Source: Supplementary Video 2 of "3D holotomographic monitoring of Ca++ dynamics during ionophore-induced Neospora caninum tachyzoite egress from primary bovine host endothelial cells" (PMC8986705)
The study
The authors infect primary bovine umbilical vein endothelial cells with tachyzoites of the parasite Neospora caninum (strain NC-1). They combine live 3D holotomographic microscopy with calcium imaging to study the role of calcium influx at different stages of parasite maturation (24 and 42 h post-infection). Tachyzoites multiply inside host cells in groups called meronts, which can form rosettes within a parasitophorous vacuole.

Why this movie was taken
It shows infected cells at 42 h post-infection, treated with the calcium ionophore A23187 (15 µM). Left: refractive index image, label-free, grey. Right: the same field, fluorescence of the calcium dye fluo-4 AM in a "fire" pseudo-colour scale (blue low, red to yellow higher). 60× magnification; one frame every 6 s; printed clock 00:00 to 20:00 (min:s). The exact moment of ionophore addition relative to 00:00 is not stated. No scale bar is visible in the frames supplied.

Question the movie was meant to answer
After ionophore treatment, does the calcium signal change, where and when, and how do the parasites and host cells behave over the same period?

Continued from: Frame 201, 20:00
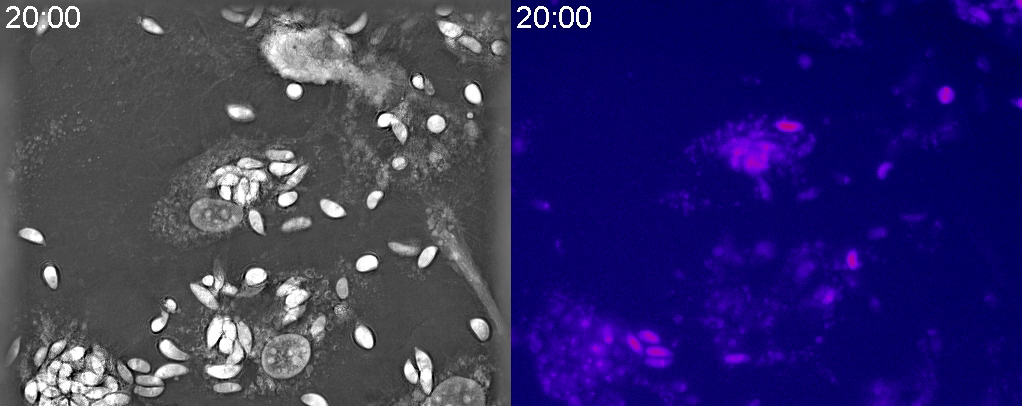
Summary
*Neospora* tachyzoites multiply inside endothelial cells, packed in vacuoles, and must loosen, cross vacuole and host membranes and move away to leave. At 00:00 the meronts are compact and some tachyzoites are already outside them. Fluo-4 rises in many parasites within 30 s, fitting calcium entry or store release. From 00:36 to 01:18 the meronts loosen, the host's labelled network, probably mitochondria, breaks into beads and a host bleb begins to swell, so parasite activation and host injury overlap. Tachyzoites leave singly: two from the middle host between 00:30 and 01:18, two from the upper host by 02:36, then mainly from the middle host (03:12 to 05:24), with sporadic exits until about 13:12. The upper rosette stays packed despite high signal, and the lower-left meront loses few parasites. Free tachyzoites mostly pivot or tip upright, with only brief slides. Fluo-4 declines slowly late on, probably through leakage or bleaching. At 20:00 egress is incomplete, and nuclei persist in the injured hosts.

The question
The movie answers this partly. The calcium signal does change: fluo-4 rises from 00:00 to 00:30 in meront tachyzoites and some lone ones. It becomes more diffuse in the upper rosette, plateaus from about 02:36 to 09:00, then weakens by 18:12 and 20:00. Host signal becomes beaded rather than uniformly brighter; part of the faint field-wide rise is background, since cell-free areas brighten too. Parasites loosen and begin to exit by 01:18, while hosts show organelle damage. Brightness does not predict exit: the bright upper rosette stays, whereas dim middle-host parasites leave. Causation remains open, because addition time is unknown, no untreated control is shown, some parasites moved from the start, and fluo-4 intensity also depends on loading, compartment and focus.

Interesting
1. Two bright free tachyzoites each lose about three-quarters of their fluo-4 within one six-second step, at 01:48 and 12:48, yet remain visible and keep reorienting. A sudden membrane leak may release the dye; rapid calcium removal is the alternative. Confidence is high for the loss and moderate for leakage. A calcium-insensitive cytosolic dye with propidium iodide would separate them. Free tachyzoites also shorten by roughly a tenth by 04:18 and broaden after about 13 min, though tilt could contribute.

2. Host injury is early and lasting. Nuclei and nucleoli stand out by 01:18 as the network beads, and a bleb beside the lower-left meront swells from about half to about two tachyzoite lengths by 11:54 while growing paler. Water may be entering hosts whose cortex has failed. Confidence is moderate for injury and low for mechanism. Propidium iodide, a cytosolic fluorescent protein and a mitochondrial marker would test this, using uninfected treated cells as controls.

3. Neighbouring meronts respond differently: the middle host's empties partly while the upper rosette stays. In the study's companion movie, probably the 24 h time point, the parasite groups brighten and round up without visible dispersal. Maturity, vacuole integrity or parasite viability may gate egress. Confidence is high for the difference and low for its cause. Vacuole-membrane and daughter-bud markers plus a viability dye, followed across many meronts, would test this.

